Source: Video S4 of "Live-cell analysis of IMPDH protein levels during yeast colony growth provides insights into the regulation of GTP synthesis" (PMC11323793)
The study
The authors grow budding yeast (Saccharomyces cerevisiae) as a monolayer in a constant-flow CellASIC microfluidic plate and follow the level of a GFP-tagged GTP-synthesis enzyme, Imd2, in single cells for about 50 hours.

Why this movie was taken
It is a control for the device. Strain KES002 (Imd2-GFP, Nhp6A-TagRFP-T) was grown in synthetic complete medium without additional treatment for 50 hours until the chamber was packed with cells, then perfused with medium containing 2.5 µg/mL DAPI, a DNA-binding dye, for 160 min. The movie is one greyscale panel, apparently the DAPI fluorescence channel (the frames carry no label); brighter means more DAPI signal. The medium inlet is beyond the right side of the viewing field and flow runs from right to left. Single focal plane, probably 40× objective. There are 33 frames, which fits about 5 min per frame, but no clock or scale bar is printed.

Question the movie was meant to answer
Does a small molecule in the perfused medium reach cells within a confluent monolayer, and when and where does staining appear?

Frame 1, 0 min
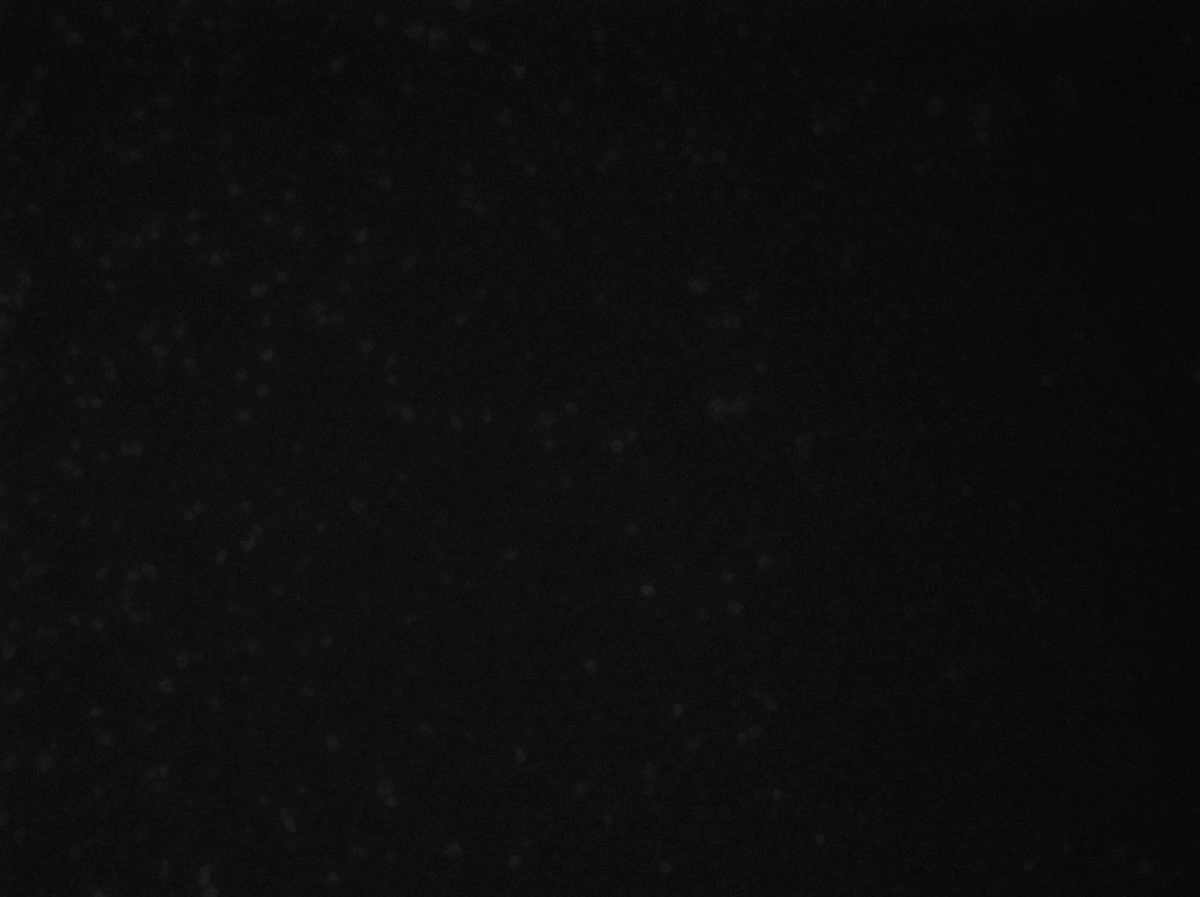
The chamber holds a crowded single layer of budding yeast, each cell enclosed by a porous glucan-mannoprotein wall and a much tighter plasma membrane. Fifty hours of growth have packed these cells together, so fresh medium entering beyond the right edge must move through narrow gaps between them, and upstream cells could consume nutrients before downstream cells receive any. DAPI tests that supply route. It glows weakly in water but brightens strongly when it binds the minor groove of AT-rich DNA, in the nucleus and in mitochondrial nucleoids. A stained cell must therefore have been reached by the dye and also have let it in. Live yeast generally take up DAPI slowly and unevenly, while cells with damaged membranes stain fast, so a dark cell would not prove that the medium missed it.

At present the layer is essentially unstained: most of the packed cells cannot be made out at all. Scattered cells give a faint signal, more of them downstream than near the inlet, the opposite of what dye arriving from the inlet should first produce. Video S5 appears to show this same field during the preceding growth, and about nine in ten of these faint cells match cells that were already bright there in both the Imd2-GFP and Nhp6A-TagRFP-T signals, far above chance. A glow in all three channels is probably broad autofluorescence from old or dying cells, though uneven illumination could contribute to the gradient. It sets the baseline for judging DAPI's arrival.

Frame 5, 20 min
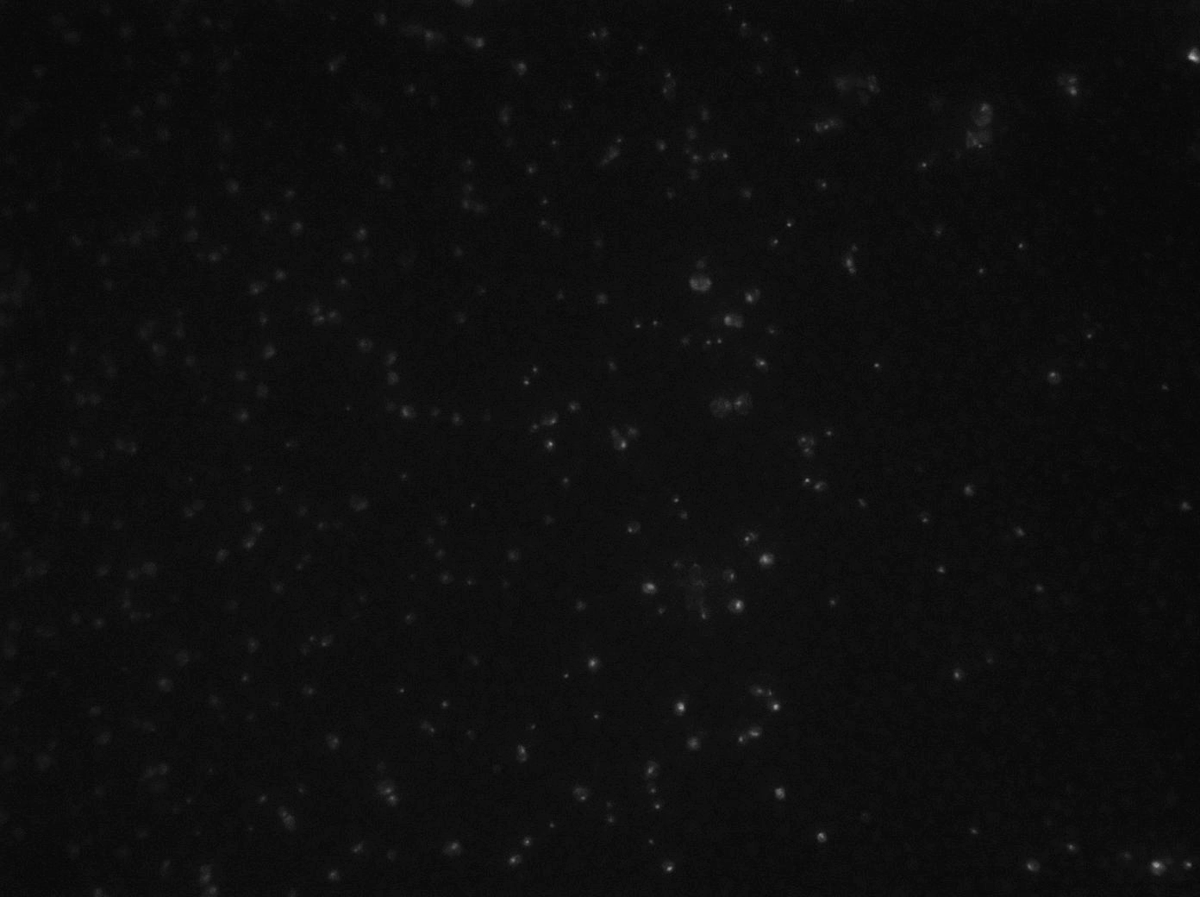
DAPI has entered the packed layer and is binding DNA in a minority of permeable cells. New signal appears within 5 min in scattered cells of the inlet-side half, then by 10 min in more cells around mid-field. After that, these cells mostly brighten in place, while cells farthest downstream stay close to their baseline glow. This order fits dye carried with the flow through gaps between cells, perhaps delayed by binding to cells on the way.

Several stained cells have a compact bright spot within a dimmer body, probably the nucleus; others show only tiny points, which could be nuclei or mitochondrial DNA. Several of the brightest cells at mid-field already glowed at baseline, supporting the idea that these are old or dying cells with leaky membranes. The intact majority stays very dim, but nearest the inlet their closely packed bodies begin to emerge as a faint mottling from about 15 to 20 min, while the layer farthest downstream does not brighten. Dye is therefore probably already seeping slowly into intact cells where it arrives first, and uptake rather than delivery limits their staining.

The layer also spreads slowly: stained cells near the inlet shift upstream and those farthest downstream shift a few tenths of a cell width or less the other way, probably because the cells are still growing.

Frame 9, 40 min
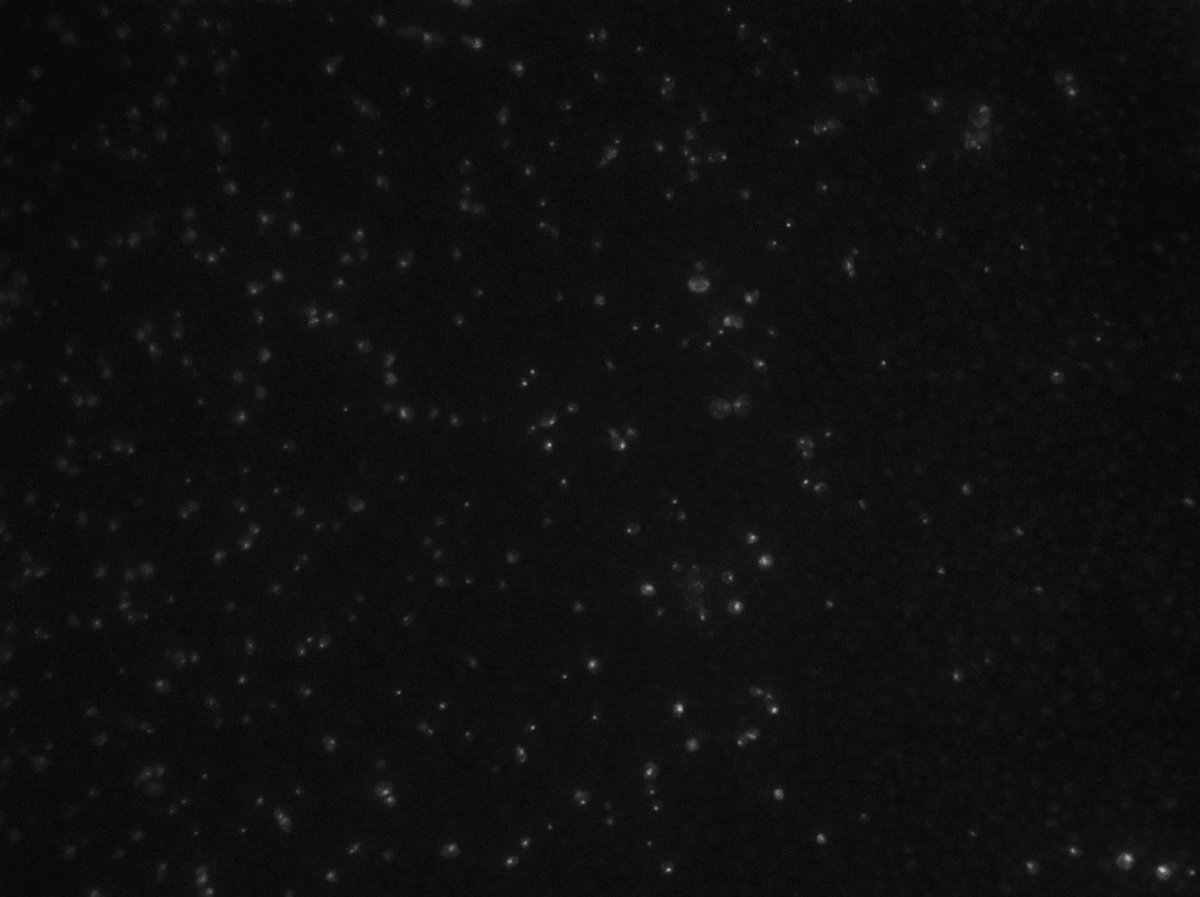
DAPI has now reached the permeable cells farthest downstream, so the medium passes across the whole visible layer of packed yeast. Staining moves through the field as a front: typical permeable cells reach half of their early rise at about 10 min in the inlet-side half, 15 to 20 min at mid-field and 35 min farthest downstream. Many downstream cells gain a compact spot, probably dye on nuclear DNA, and sharp points appear where no cell was visible before. The permeable mid-field cells keep brightening, but more slowly than before, as if their DNA-bound dye is only starting to approach balance with the medium. This staggered timing strengthens the case for delivery along the flow, although slower uptake downstream could contribute.

Nearest the inlet, the faint mottling of intact cells strengthens and spreads. They are probably accumulating DAPI slowly, having had the longest exposure, while most intact cells elsewhere remain dark. One cell on the inlet side that had only a faint glow gains a bright spot between 25 and 40 min, long after its stained neighbours. Since dye had already arrived, its own barrier probably began to fail.

A bright stained cell at the inlet edge slides along that edge and leaves the field by 35 min, part of the continuing shift of the inlet-side layer.

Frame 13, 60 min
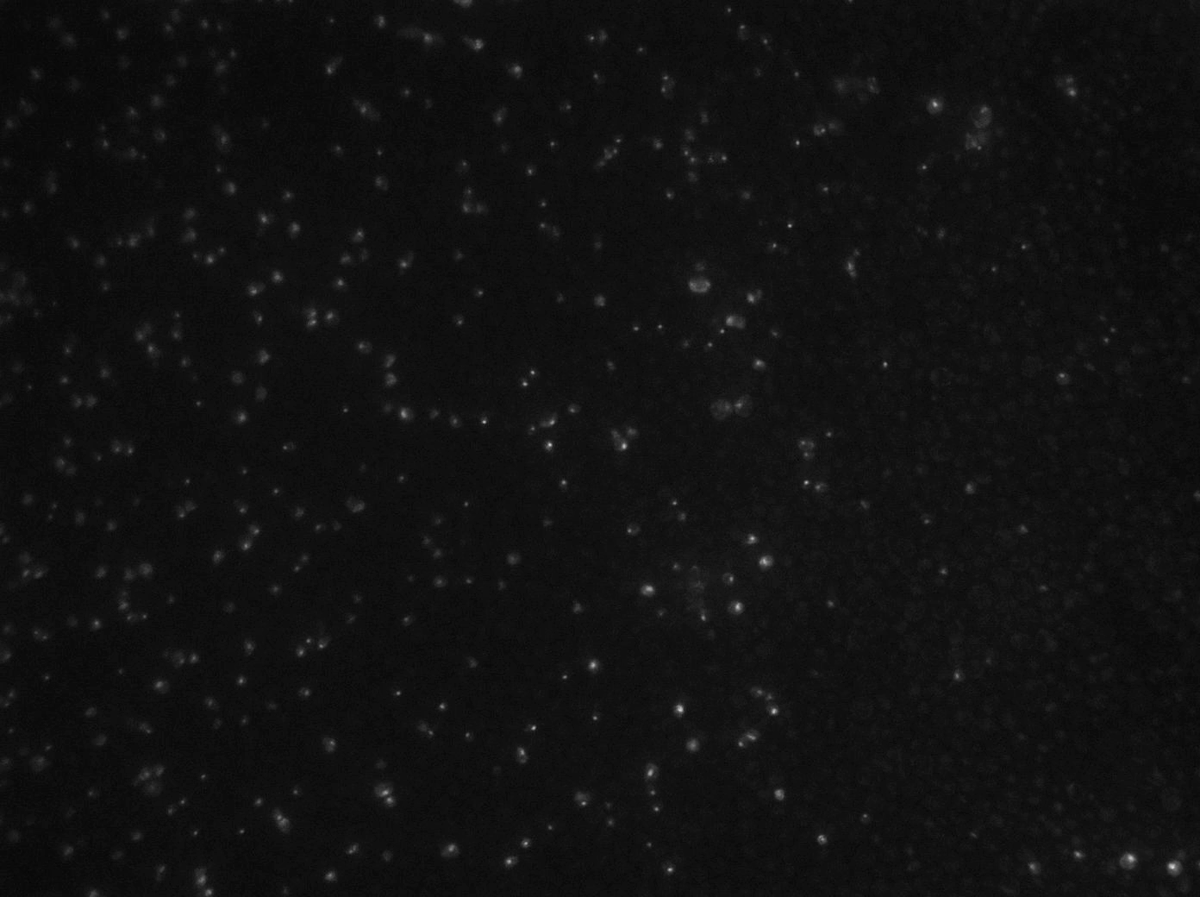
The intact majority nearest the inlet is still taking up DAPI slowly: their faint, closely packed outlines become clearer and extend farther toward mid-field. Some appear as dim rims around darker centres, which could be dye in cytoplasm around a large unstained vacuole or dye held at the wall. Few show a distinct nuclear spot, so rapid entry through broken membranes is unlikely, although slightly sharper focus may help reveal the rims.

Permeable cells have not all reached balance with the medium. Those in the inlet-side half and at mid-field gain less than about a tenth, close to a plateau, but those farthest downstream, which the dye reached last, brighten by about a third. A few cells change abruptly: one toward the downstream side of mid-field gains a sharp point between 40 and 45 min, probably DNA staining after its membrane became permeable, and the late-staining inlet-side cell fills with signal.

Stained cells near the inlet also creep steadily upstream, by up to about a third of a cell width and farther the closer they lie to it. Mid-field cells stay put, while those farthest downstream edge slightly downstream. Video S5, apparently the same field before DAPI, shows the same spreading, so it is not a response to the dye. Cells on both sides of mid-field are probably still growing and pushing neighbours outward, though individual divisions cannot be seen.

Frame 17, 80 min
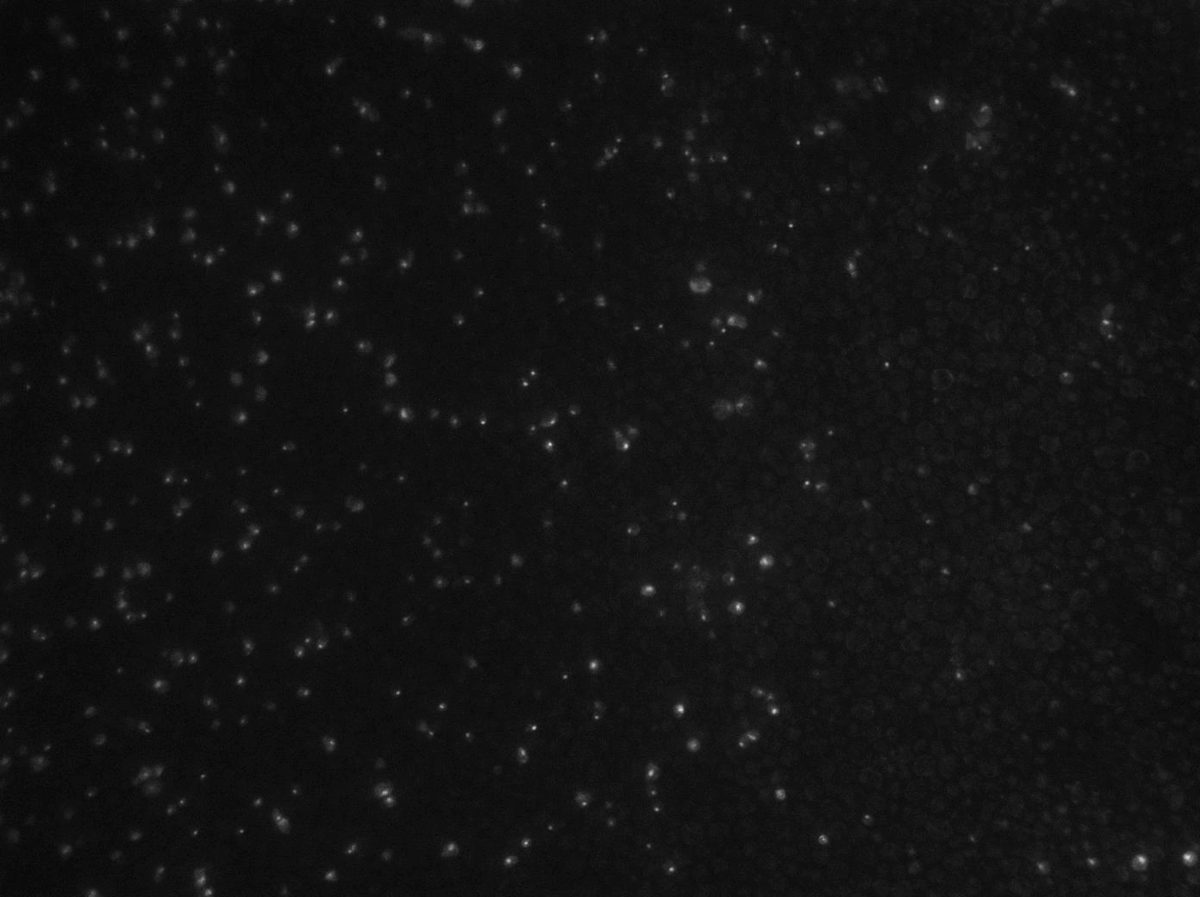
Intact cells in the inlet-side half continue to take up DAPI slowly, as their outlines sharpen gradually and become traceable closer to mid-field. Several larger cells now show a thin rim around a dark centre. That pattern suits cytoplasm pressed outward by a big vacuole, perhaps in older mothers, but dye at the wall or a slight focus change could also produce it. Most still lack a distinct nuclear spot, so their outer barriers probably still slow entry.

A few cells behave differently. A small cluster near the inlet held only faint points at 60 min, then brightened abruptly between 70 and 75 min, with signal filling part of an adjoining body. In the same interval a dark cell far downstream gains a bright spot between 70 and 80 min, and one at mid-field begins to stain by 80 min. Such sudden, isolated changes in places the dye had already reached suggest membranes becoming permeable, possibly through cell death, rather than a new supply of dye.

Permeable cells at mid-field are nearly constant, consistent with balance with the medium, but those farthest downstream still brighten by about a fifth. Stained cells closest to the inlet, especially along one side of the chamber, keep shifting upstream, supporting continued growth pressure there.

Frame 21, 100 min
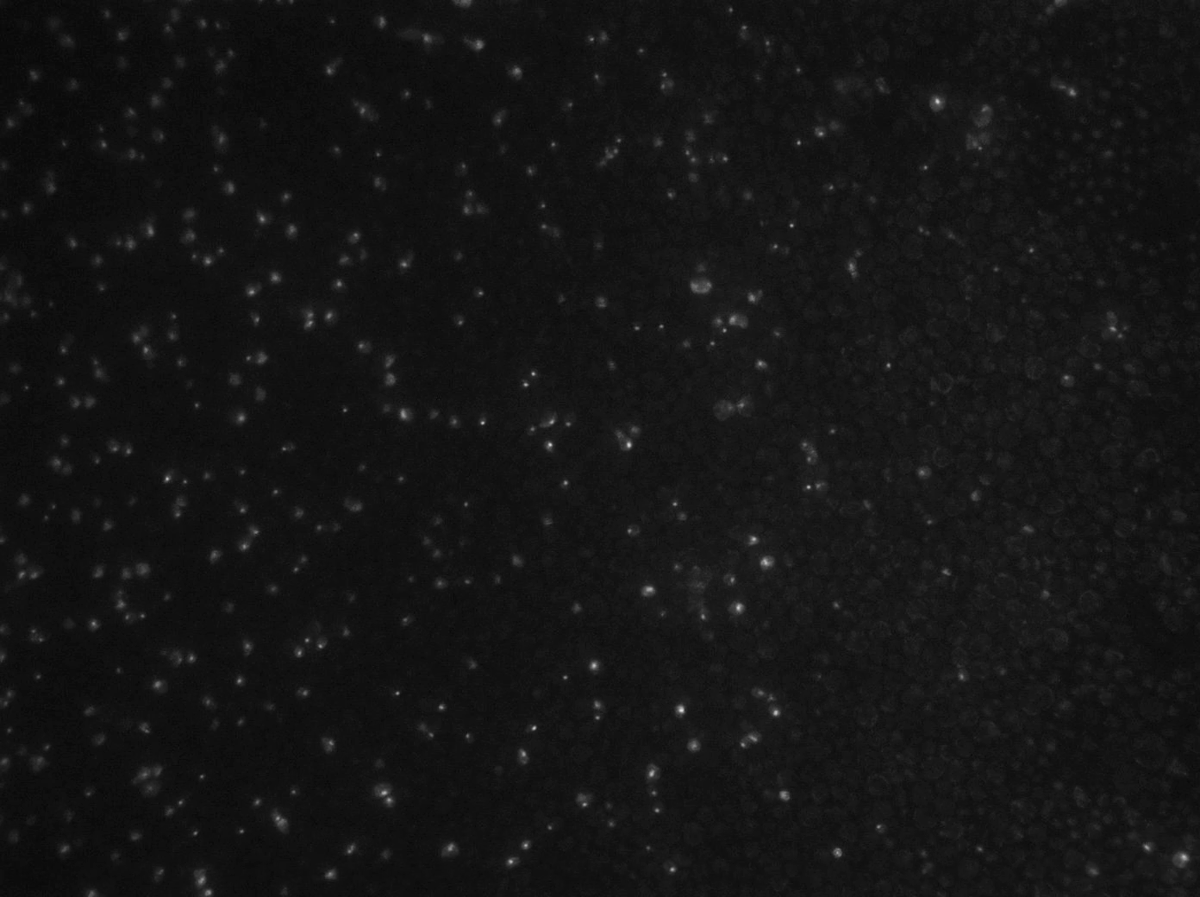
Growth pressure near the inlet appears to be released in a burst. Along one side of the chamber, the brightest stained cells barely move between 80 and 90 min, then slide upstream by roughly two cell widths by 100 min, and one leaves the field. Neighbours farther from the inlet shift less, mostly in the last 5 min. In other confined yeast populations, proliferating cells fill the space and then build up pressure on their neighbours (PMC11809470). Such pressure probably builds and yields here, though cells dislodged at the inlet edge could also make room.

One cell between mid-field and the inlet stains gradually, with its body clearly brighter from 90 min. That suits a membrane slowly losing its barrier. A previously faint cell far downstream also gains signal between 85 and 90 min. The cluster that brightened by 80 min does not keep brightening.

Intact cells in the inlet-side half keep brightening at a steady pace. Their rims become clearer and mostly lack nuclear spots, so slow uptake continues. Permeable cells at mid-field are nearly constant, while those farthest downstream still gain slightly.

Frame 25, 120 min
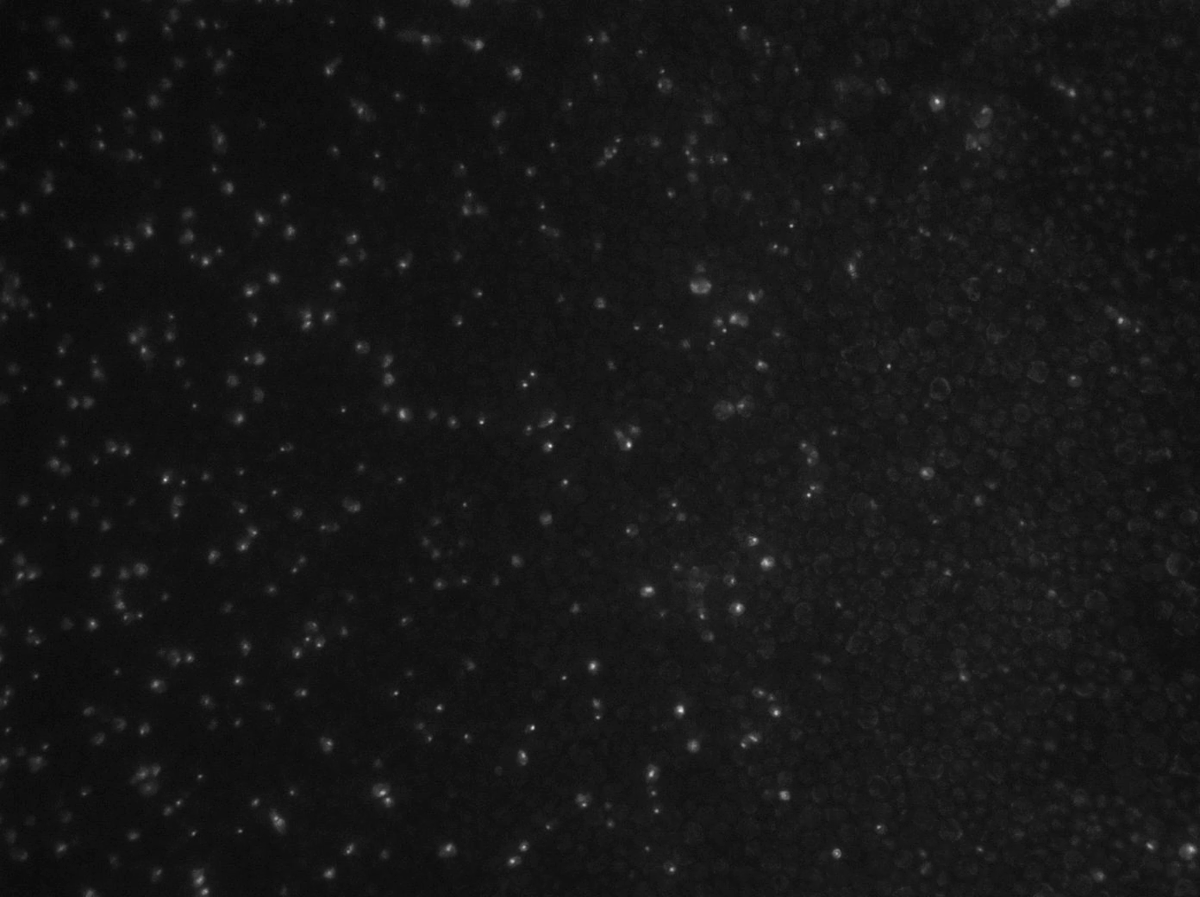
Slow DAPI uptake by the intact majority continues at a steady pace, and cell outlines can now be traced from the inlet to mid-field. In the inlet-side half, a few large cells show more complete rims around dark centres, still compatible with thin cytoplasm around a big vacuole. In one inlet-side corner, many neighbouring cells show small, faint blobs that are somewhat clearer now. These may be nuclei beginning to stain in cells with the longest exposure, though cells lying slightly out of focus could look similar. The intact signal shows no sign of levelling off, so these cells remain far from balance with the dye outside.

Growth pressure appears to shift the inlet-side layer again, but more gently than the earlier slide. Stained cells there move little until 110 min, then drift upstream by less than a cell width. One stained cluster is drawn into a diagonal line as its neighbours rearrange, supporting stop-and-go yielding.

Permeable cells at mid-field stay nearly constant, as expected if their DNA-bound dye is balanced with the medium, while those farthest downstream still creep brighter.

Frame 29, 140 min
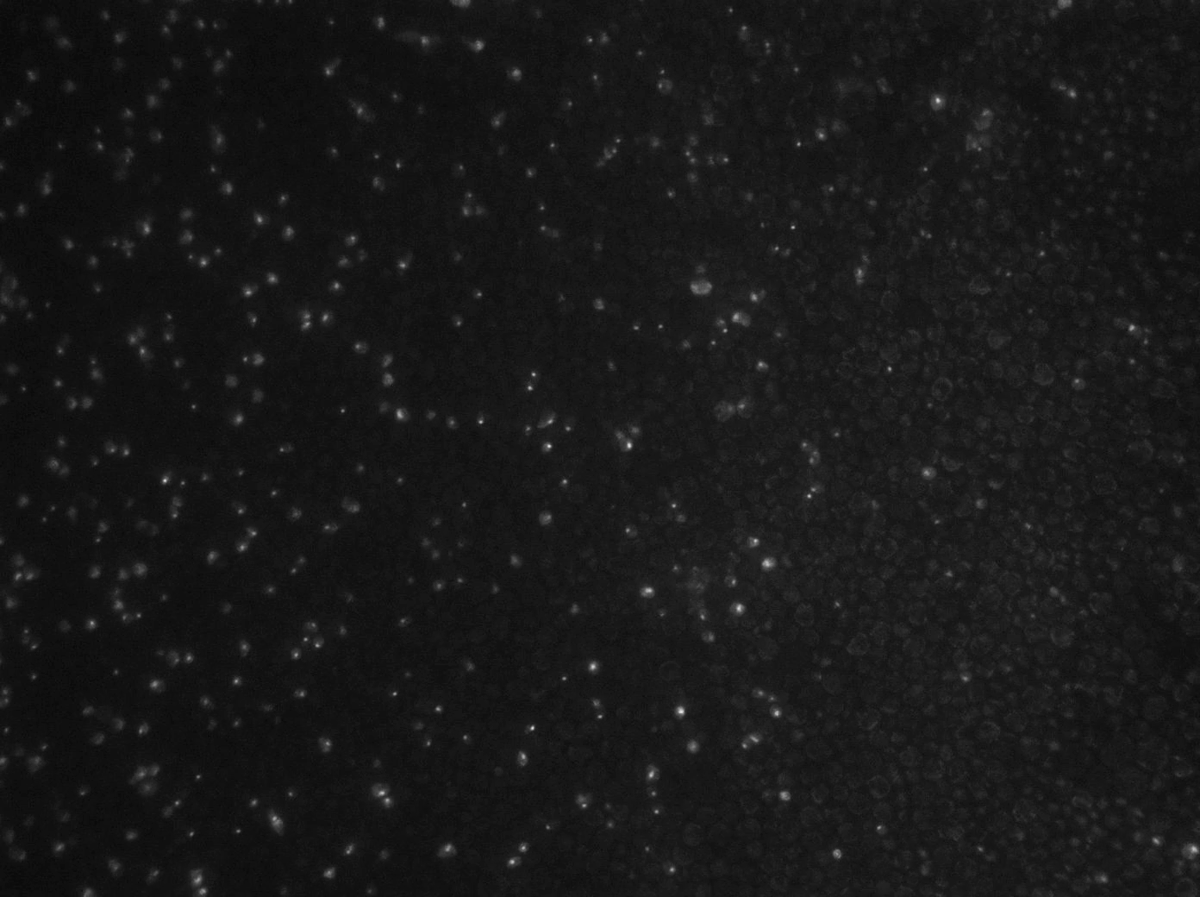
The intact majority keeps taking up DAPI steadily near the inlet, where cell bodies and rims grow brighter and easier to trace, while intact cells far downstream remain almost invisible. Dye had reached permeable cells there by 40 min, so failed delivery alone cannot explain this persistent difference. Intact downstream cells may receive less free dye if upstream cells bind some of it, or they may admit less. In yeast, uptake of another cation, TPP+, depends on growth phase and wall properties, and the wall can be its main barrier (PMC6791849), so nutrient depletion along the flow could contribute. This movie cannot separate these possibilities.

Membranes still fail one cell at a time. In the downstream half, a cell that was dark at 120 min gains a bright point between 125 and 135 min, and another small point appears farther downstream at about the same time. These cells had long been exposed to dye, so a lost barrier is the likely trigger.

The layer nearest the inlet still yields gently upstream. One stained cluster moves about half a cell width, mostly before 130 min, then nearly stops, consistent with intermittent release of growth pressure. Most permeable cells already stained stay nearly constant.

